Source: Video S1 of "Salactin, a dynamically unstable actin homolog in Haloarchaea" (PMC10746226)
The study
The authors identify Salactin in this rod-shaped, salt-loving archaeon, film the tagged protein in living cells, study the purified protein in vitro, and test what happens to cells that lack the gene.

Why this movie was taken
It is part of the first description of Salactin in living cells. Cells carry a plasmid expressing Salactin fused to the green fluorescent protein msfGFP from a strong constitutive promoter, in addition to the untagged native copy (the text indicates strain hsJZ52). The single greyscale channel shows Salactin-msfGFP: brighter means more tagged protein. There is no separate marker for the cell outline or DNA. Cells were under an agar pad at 37°C, imaged by near-TIRF (HiLo) fluorescence with a 488 nm laser. The methods give one image every 30 s for 30 min to 1 h for this type of movie; the file has 121 frames, but no clock is printed. Scale bar 4 µm.

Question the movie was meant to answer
Where in the cell is Salactin-msfGFP, and does its distribution change over time, and if so, how?

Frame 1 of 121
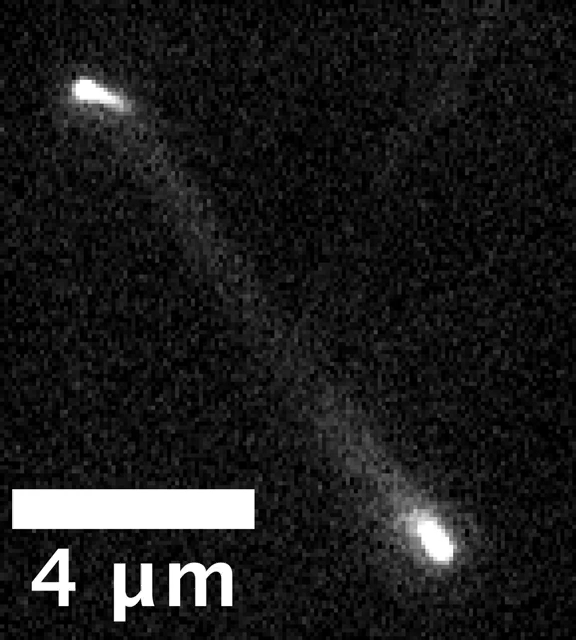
The system is a single rod of *Halobacterium salinarum*, an archaeon that balances its salty surroundings with molar potassium chloride inside, so its proteins must fold and assemble in that brine. Actin-family proteins typically bind ATP and polymerize into filaments, and ATP hydrolysis then makes the filaments easier to take apart. Relatives use this cycle differently: bacterial ParM filaments alternate between growth and collapse while pushing plasmids apart, whereas MreB guides wall synthesis. The movie asks where Salactin assembles and whether those assemblies persist, grow or dismantle.

At this moment Salactin-msfGFP is split between two pools. Most of the bright signal sits in a compact assembly at each end of the roughly 10 µm rod, while a dim haze along the body probably represents unassembled, diffusing subunits. One polar assembly is about 1 µm long and tapers toward midcell, which suggests a short filament or bundle rooted at the pole; the other is stubbier. Overexpression or the tag could exaggerate these deposits, and one frame cannot separate dynamic polymer from static aggregate. The haze fades near midcell, perhaps where the cell is narrowing to divide or lies slightly out of focus; without an outline marker, two cells end to end also remain possible.

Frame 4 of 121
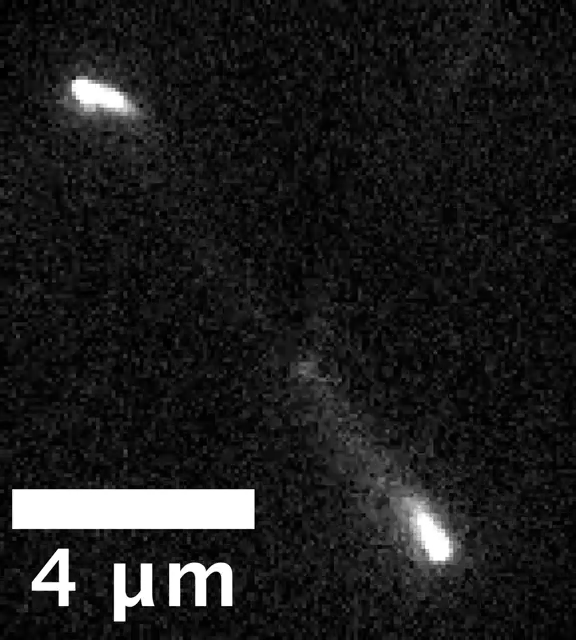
Salactin appears to be moving from the dispersed pool into polar polymer in one half of the rod. Over about 90 s (at 30 s per frame), the tapered polar assembly thickens and extends slightly toward midcell, while the haze in its half first turns patchy and then falls almost to background. Subunit capture by a growing filament or bundle would explain both changes. The faint patches that appear and vanish along the body may be small, short-lived oligomers, though they are close to the noise. The opposite assembly also looks somewhat longer and narrower, yet its half keeps its haze.

That contrast is informative: a free protein should even out along 10 µm within seconds to tens of seconds. Haze that now stops near midcell therefore favours a division barrier or two abutting cells, although slowly diffusing oligomers could also do this. Bleaching alone should dim both halves, but a tilt of one half out of the illumination remains possible.

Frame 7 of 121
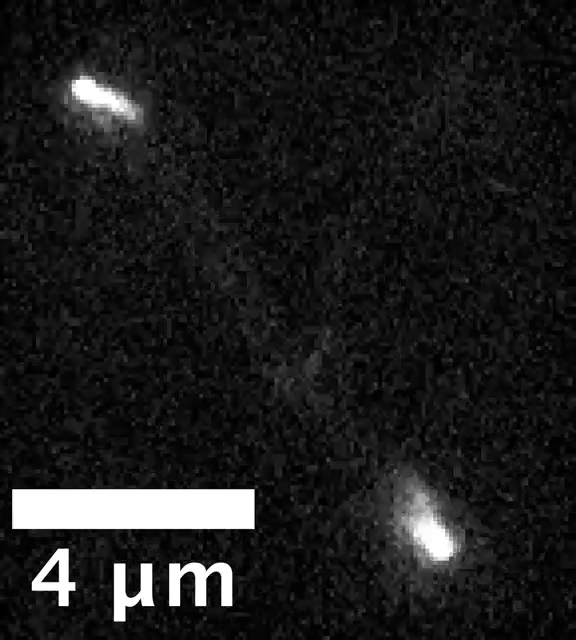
Salactin's dispersed pool is changing in both halves of the rod while the polar assemblies persist. In the half that had kept its haze, the signal along the body stays visible for about 60 s, then drops close to background within the next 30 s. The assembly at that pole now has a bright core and a dimmer, broader extension toward midcell. Subunits or short filaments collecting beside an existing bundle could produce this, but a shift of the cell body out of the thin illuminated layer would also remove haze this quickly. The saturated core hides any real gain in protein.

The opposite assembly keeps its length but becomes thinner, perhaps as a bundle tightens or loses filaments, while only faint haze remains in its half. Until the drop, the two halves still differed about threefold; afterwards they are similarly dim. The contrast was therefore temporary, which weakens my earlier case for a midcell barrier without removing it. Whether this is one cell or two remains open.

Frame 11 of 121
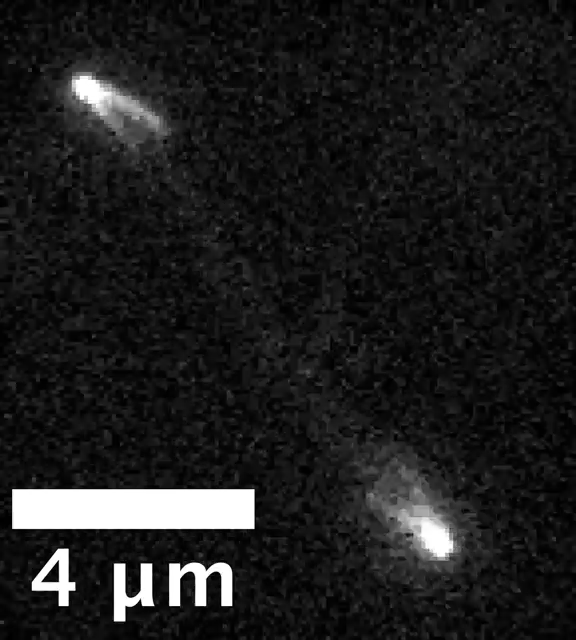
Salactin at the tapered pole is opening from a single compact rod into two arms that share one polar base. The base stays put as a bright core while one arm lengthens toward midcell by about 0.3-0.4 µm over roughly 2 min, and a second, fainter arm becomes distinct beside it within the first minute. That favours polymer anchored at the pole and growing at its midcell end, and it weakens the static-aggregate reading. The arms are dimmer than the original rod, so a bundle may also be splaying into thinner filaments that slide or spread. They diverge by about 0.5 µm, perhaps because they follow opposite sides of the cell. The thinning I earlier linked to a tightening bundle now looks more like the start of this separation.

At the other pole, the dim extension broadens toward midcell while the core persists, possibly unresolved splayed filaments. A faint oblique streak meets the rod near midcell and runs away from its axis. It varies in brightness but keeps its place, so it probably belongs to a neighbouring cell rather than to a short-lived Salactin filament.

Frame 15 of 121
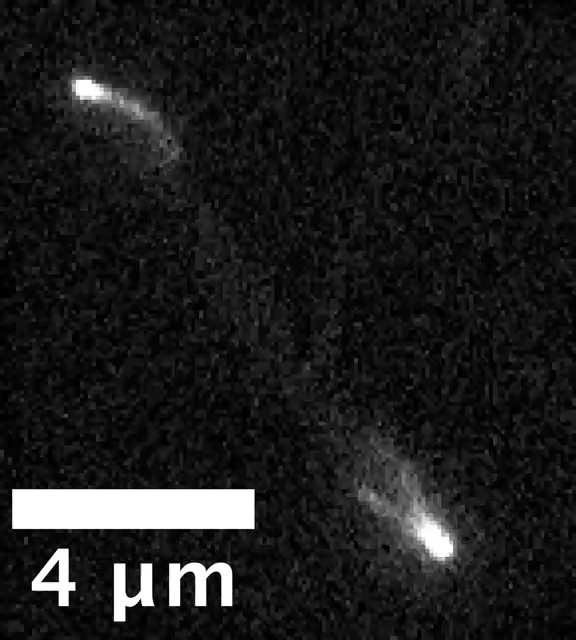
Salactin at the tapered pole is both extending and losing polymer. The main arm keeps its bright polar base and gains roughly 0.3-0.4 µm toward midcell in 2 min, curving as if it followed the cell boundary. The second arm stays distinct for 60 s, then is gone 30 s later. Such a fast loss suggests abrupt disassembly, as in ParM-like filaments, though it could also have joined the main arm or left the thin illuminated layer. The surviving arm then dims along its length while haze strengthens slightly in that half, consistent with subunits returning to the dispersed pool. A change in focus could mimic this.

At the opposite pole, the broad extension resolves into two arms sharing one bright core, supporting the earlier guess of splayed filaments. Both poles thus seem to anchor several filaments at once.

The oblique streak near midcell is still faintly visible in the same place, as expected of a neighbouring cell.

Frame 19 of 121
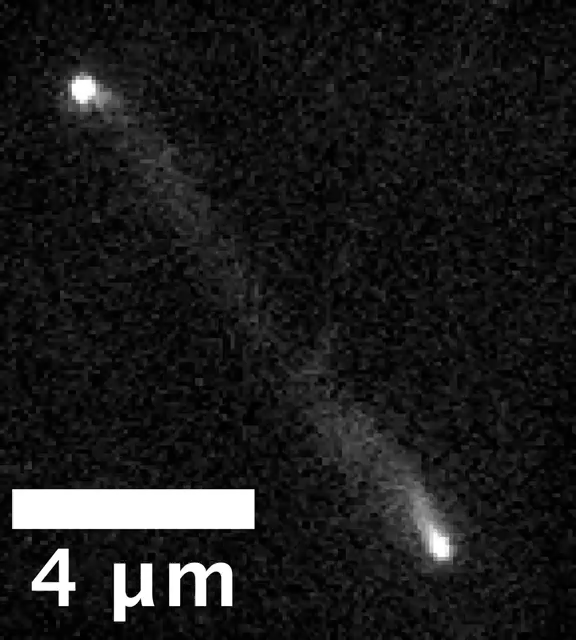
Salactin at the tapered pole behaves as a dynamically unstable polymer, with slow growth followed by abrupt collapse. The curved arm advances about 0.3-0.4 µm toward midcell in the first minute, slows near 2.4 µm from the pole, then is almost entirely lost within one 30 s step. Only a compact polar focus and a short stub remain, while haze strengthens along that half as if the released subunits had rejoined the dispersed pool. Because the body haze brightens and the focus stays sharp, a simple loss of focus is less likely. Losing a cap of ATP-bound subunits could trigger this, as in ParM, but nucleotide state is not visible here. The arm's earlier dimming was therefore not the start of its disassembly, since it kept growing.

At the opposite pole, one arm disappears within 30 s, then the bright core gradually shrinks and haze spreads toward midcell, rising further in the same 30 s as the collapse. Both polar foci survive, and probably anchor or nucleate new filaments.

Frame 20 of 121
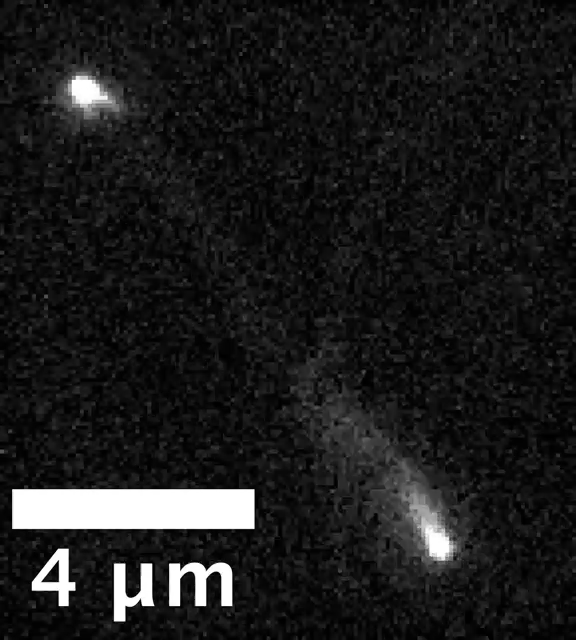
Salactin at the tapered pole reassembles within one 30 s step of its collapse. The surviving focus enlarges and the dim stub becomes a bright wedge pointing toward midcell, while the haze along that half drops nearly to background. Recapture of the released subunits at the polar base would explain both changes, and supports the idea that the focus seeds new polymer. The stub gains brightness far more than length (its tip stays roughly 0.7-0.8 µm from the focus), so several short filaments are probably starting together or bundling. A fainter bulge beside the wedge may be a second one.

A tilt of the cell body out of the illuminated layer could also remove the haze, but would not readily explain the brighter pole.

The opposite pole changes little: its core and tapered extension persist, and its half keeps its haze. The two halves therefore assemble out of step, which again makes a midcell barrier or two abutting cells plausible.

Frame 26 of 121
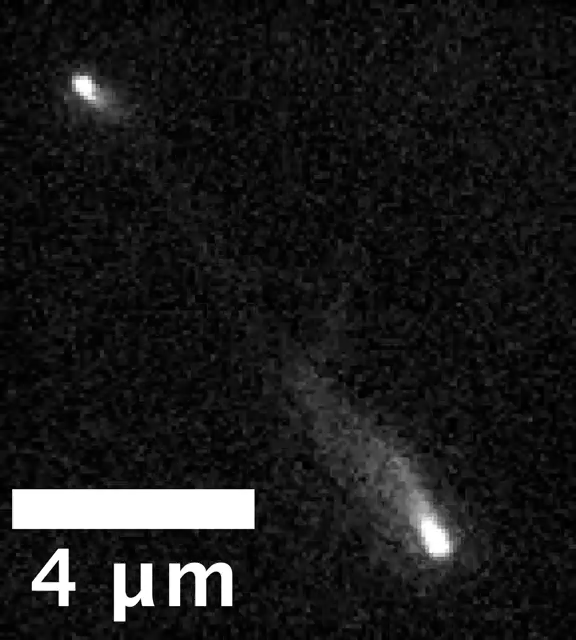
Salactin's reassembly at the tapered pole does not lead to sustained growth. The new polymer forks into two short prongs within 30 s, and the brighter prong persists for about another minute. It then loses intensity over the next 60 s, leaving a smaller polar focus with a dim stub still under 1 µm long. The filaments probably started together but shortened or lost members before any pulled ahead. This decline is more gradual than the earlier collapse, and bleaching alone is unlikely because the opposite assembly stays bright.

At that opposite pole, an extension briefly sharpens into a narrow arm along one side of the cell, then broadens again within 30 s. The core persists, and haze fills its half more strongly by the end, consistent with local exchange between filaments and subunits.

Faint haze returns intermittently in the other half, even while its polar polymer is bright, so my simple recapture account now looks too neat. Small focus changes may contribute, and the midcell barrier remains unproven.

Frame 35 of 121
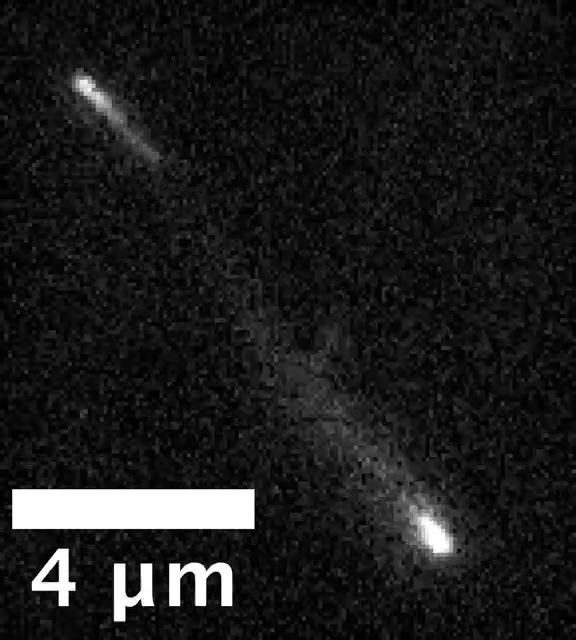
Salactin at the tapered pole leaves its short-stub state and starts a new phase of filament growth from the same base. Within the first minute a thin arm reaches about 1.1 µm. For the next 30-60 s the stretch beside the polar focus dims, in one frame leaving a round focus and only a faint distal trace, but polymer near 0.9-1.2 µm from the pole stays visible. The filament therefore probably lost short bundle members near its base, or that stretch briefly left the thin illuminated layer, rather than collapsing. The tip keeps advancing, to about 1.4-1.5 µm and then 1.8 µm, at roughly 0.2 µm/min, while the shaft straightens and brightens. Elongation from a persistent focus supports polar nucleation or anchoring, with growth probably fed by the dispersed pool.

At the opposite pole, the side arm disappears within 90 s. The core then broadens slightly as its haze slowly declines, consistent with subunits joining short polymers, although bleaching could contribute.

Haze reaches from pole to pole while the basal stretch is dim, but it stays about three times stronger in the opposite half for minutes. A midcell barrier, two abutting cells or a tilted rod therefore all remain possible.

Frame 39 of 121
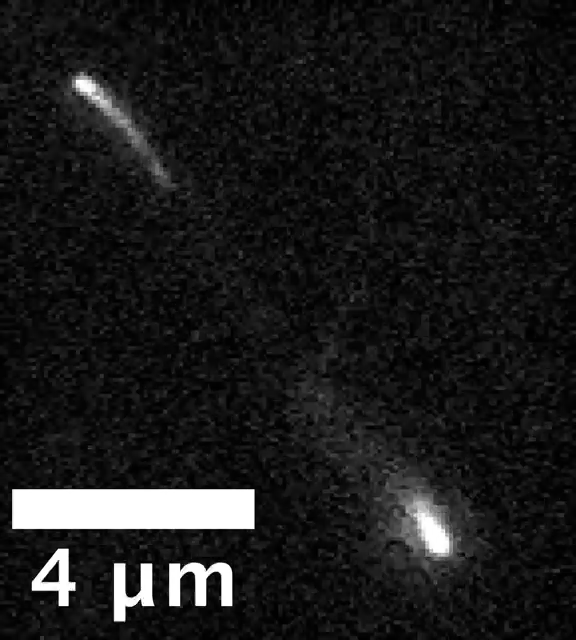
Salactin at the tapered pole is in a sustained growth phase. The single filament keeps its bright polar base and lengthens by about 0.4 µm in 2 min to roughly 2.2-2.3 µm. That is close to the length at which the earlier curved arm collapsed, yet this filament shows no sign of shortening, so it cannot yet say whether length limits survival. The shaft also becomes more evenly bright and bows gently, perhaps through bundling and bending along the cell boundary. Whether subunits join at the midcell tip or the polar base cannot be told without a mark on the polymer.

Haze beyond the tip is clear at 30 s, then sinks close to background as the filament grows, consistent with subunit consumption. At the opposite pole the core becomes somewhat longer and narrower within a dim halo while haze along the body thins, probably local assembly too, although bleaching or focus could contribute to the haze loss.

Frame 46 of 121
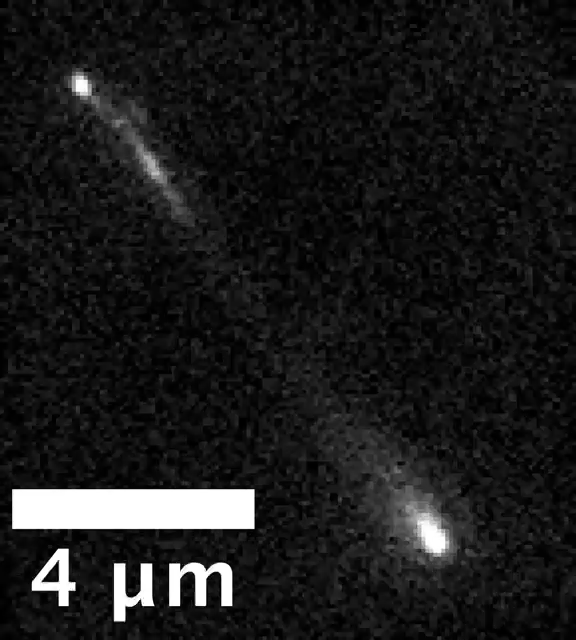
Salactin's filament at the tapered pole keeps growing but is thinning near its base. Over 3.5 min its midcell tip advances about 0.6 µm, to roughly 2.9 µm. Meanwhile the thick polymer beside the pole, still bright after the first minute, fades until a compact focus is joined to the shaft by only a dim stretch. Short bundle members near the base have probably disassembled, leaving fewer, longer filaments; partial release from the pole, or that stretch leaving the thin illuminated layer, are alternatives.

A brighter segment now offers the mark I lacked: it stays about 1.7-1.8 µm from the pole over the last 90 s while the tip moves past it. This favours subunit addition at the midcell end, since insertion at the base should push it outward. It could instead be simply where the filament lies nearest the coverslip.

At the opposite pole, the core shortens while haze toward midcell strengthens by the end, suggesting partial disassembly there.

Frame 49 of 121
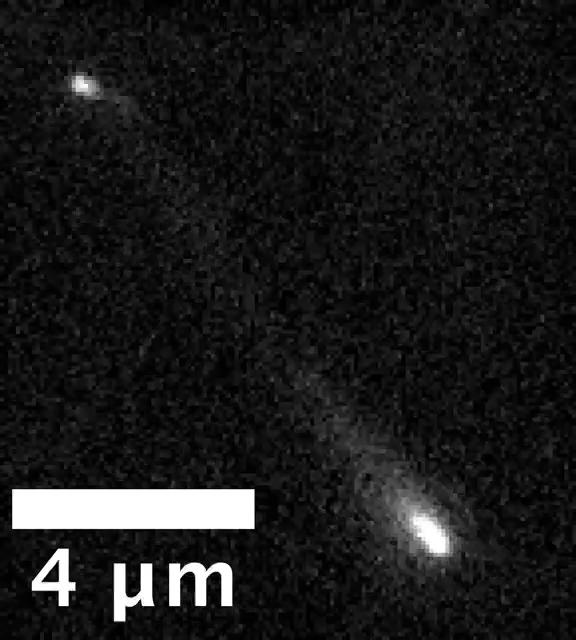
Salactin's longest filament so far grows for another minute, then undergoes catastrophic disassembly within one 30 s step. Its midcell tip first advances about 0.4-0.5 µm, to roughly 3.4 µm, well past the 2.4 µm or so at which the earlier arm collapsed, so that length is not a fixed limit. The shaft dims as it extends. The brighter segment near 1.8 µm loses about half its intensity in the first 30 s and hardly stands out afterwards, probably because a short bundle member disassembled; it no longer serves as a mark for where subunits join. Then more than 2 µm of polymer disappears, leaving the polar focus and a faint, bent stub about 1 µm long. Loss is thus at least several µm/min, ten times faster than growth or more, consistent with dynamic instability from the midcell end, though severing along the shaft is possible.

Just before collapse the filament was continuous from focus to tip, so partial release from the pole now looks unlikely. Only weak haze follows, as expected if subunits from a thin filament spread through the cell, although a local focus change could contribute. The opposite core lengthens modestly toward midcell; whether it captures these subunits cannot be told.

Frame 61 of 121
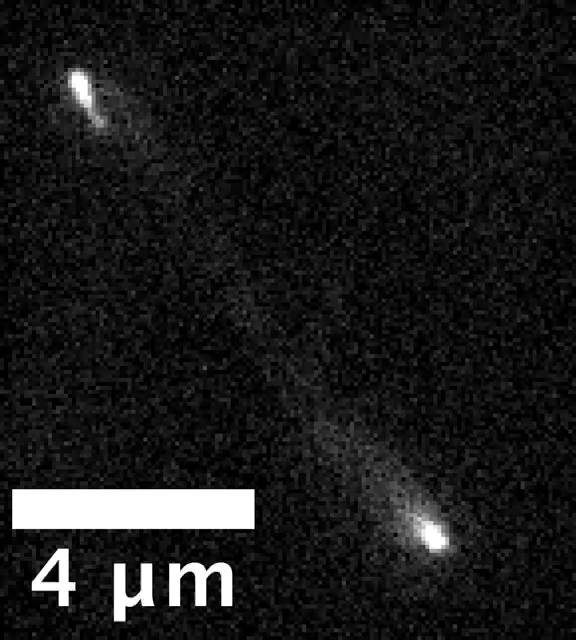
Salactin at the tapered pole regrows, loses that filament, then starts another from the same base, all within about 6 min. The focus enlarges in the first minute while haze spreads along its half. An arm then emerges and reaches roughly 1.2 µm as the haze falls. Within the next minute the arm's middle is lost, leaving a distal piece about 0.8 µm from the focus and stronger haze. Such a gap favours severing or loss behind the tip, so my earlier preference for collapse from the midcell end is less secure, although that stretch could have left the illuminated layer.

The piece is nearly gone a minute later. A faint spot then appears nearly 3 µm from the pole, possibly a drifting fragment or a new short polymer. Meanwhile a fresh arm grows to about 1 µm on the other side of the cell axis, showing that the pole does not fix one filament direction.

The opposite core persists but shortens modestly, still surrounded by haze, without a comparable collapse.

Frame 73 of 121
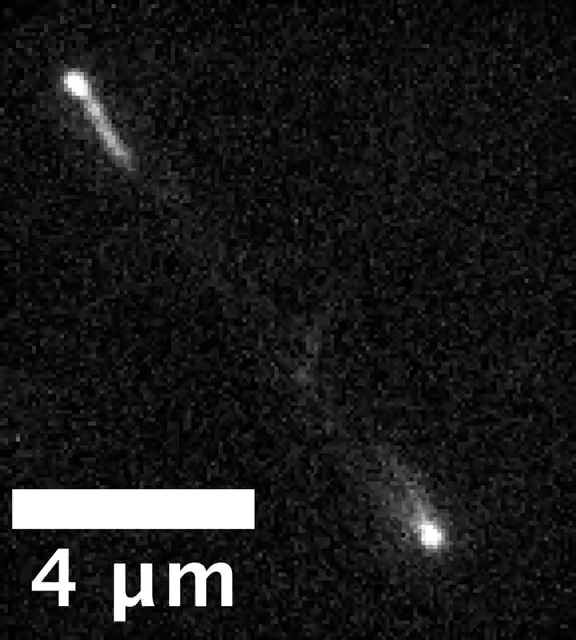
Salactin at the tapered pole rebuilds its filament after a brief setback. The arm first retracts to a stub about 0.7 µm long within 60 s, then grows for 5 min to roughly 1.8 µm, averaging about 0.2 µm/min with a pause of up to a minute near 1.5 µm. This resembles the steadier earlier growth phases and suggests a repeatable elongation rate, well below that of collapse. The shaft is thick and bright early, then thins while the polar focus stays bright, so some short bundle members have probably been lost from a surviving longer filament.

At the opposite pole, the core becomes smaller and rounder in the last 2 min, haze toward midcell declines, and a dim side arm emerges about 1 µm from it. Salactin may be shifting into thinner polymer there, although bleaching could contribute to the dimming.

The oblique streak near midcell becomes clearer at the same place and angle, favouring a faint filament or edge in a neighbouring cell over a drifting fragment.

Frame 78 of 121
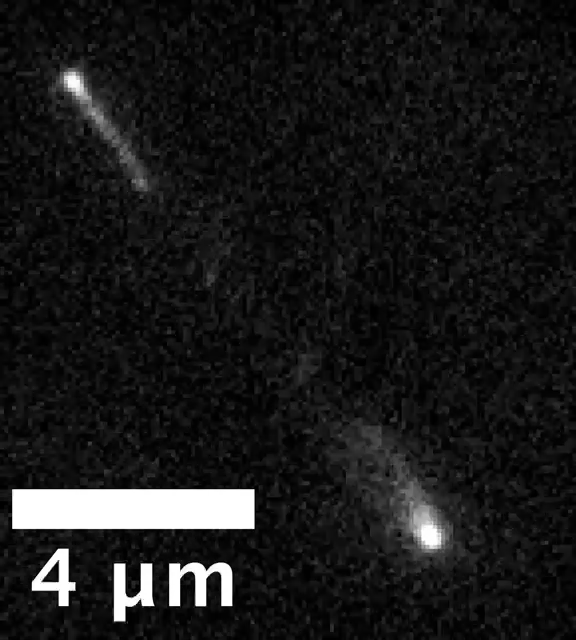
Salactin's filament at the tapered pole keeps elongating, but in steps. Its tip hardly moves for 30 s, advances about 0.5 µm over the next minute, then stalls for another minute near 2.1-2.2 µm from the pole. The average of about 0.2 µm/min matches the previous phase. Haze appears along that half during the advance and then fades, so supply and growth are not simply opposed.

While the tip advances, the shaft develops a brighter basal stretch that ends about 0.8 µm from the pole, with a dim gap beyond it. Within a minute the shaft is continuous again and evenly thin. A short filament probably bundled beside the long one and then shortened. Because this gap closed without loss of the distal part, the earlier gap is weaker evidence for severing than I suggested.

At the opposite pole, the core lengthens modestly toward midcell, and its side arm sharpens briefly before blurring into broad haze, consistent with continuing local exchange. The midcell streak fades to a trace.

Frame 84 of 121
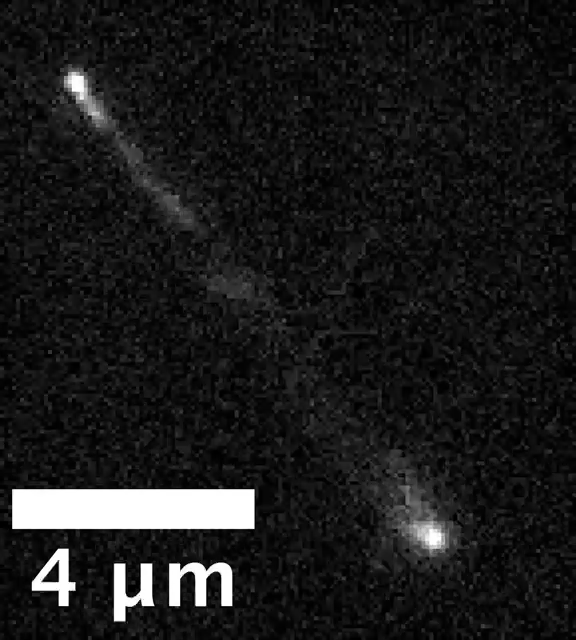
Salactin now has a long filament at each pole, and the two behave independently: one keeps growing while the other suddenly shortens. The tapered-pole filament extends almost steadily from about 2.2 to 3.1-3.2 µm in 3 min, roughly 0.3 µm/min and slightly faster than in the last phase. Its outer shaft dims and bows, while a bright basal stretch of about 0.8 µm reappears, probably another short filament bundling beside the long one.

At the opposite pole, what I described as a side arm blurring into haze resolves into a filament rooted at the core, reaching about 2.5 µm along one side of the cell. Within one 30 s step its outer micrometre is lost, leaving a diffuse stub. This is the clearest sign so far that both poles support slow growth and abrupt loss. The other filament's survival argues against a cell-wide trigger, although a local tilt could hide the lost part.

A faint patch beyond the growing tip persists near midcell; it could be small oligomers or dispersed protein.

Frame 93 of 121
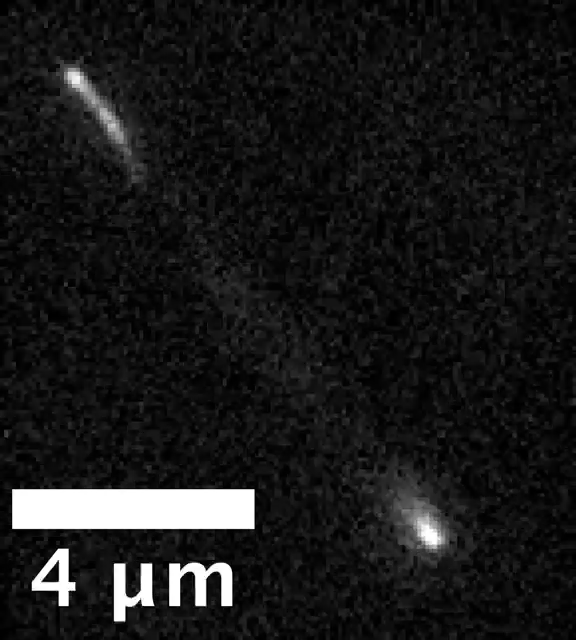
Salactin at the tapered pole reaches its longest filament yet, collapses, and regrows from a remaining stub. The tip advances for 90 s from about 3.2 to 3.8 µm, some 40% of the distance between the polar foci, at roughly 0.4 µm/min. About 2.5 µm is then lost within a single 30 s step, leaving a dim polar stub about 1.2 µm long. This stub may be a rescued filament whose shrinkage stopped, or a shorter bundle member exposed when the long one vanished; the earlier bright basal stretch makes the second plausible.

Regrowth begins at once, to about 1.4 µm after 30 s and 2.0-2.1 µm by the end. The shaft brightens and its bright stretch lengthens as the polar focus dims, suggesting that protein held in short polymer at the pole now lies in longer, bundled filaments.

Right after the collapse, diffuse haze replaces the filament along its former path and reaches past midcell. It clears near the pole within 30 s but lingers around midcell, consistent with released subunits dispersing, though a brief focus change could add to it. At the opposite pole, the diffuse stub gives way to broad haze, then the core lengthens modestly toward midcell, probably through local assembly, without regrowing its long filament.

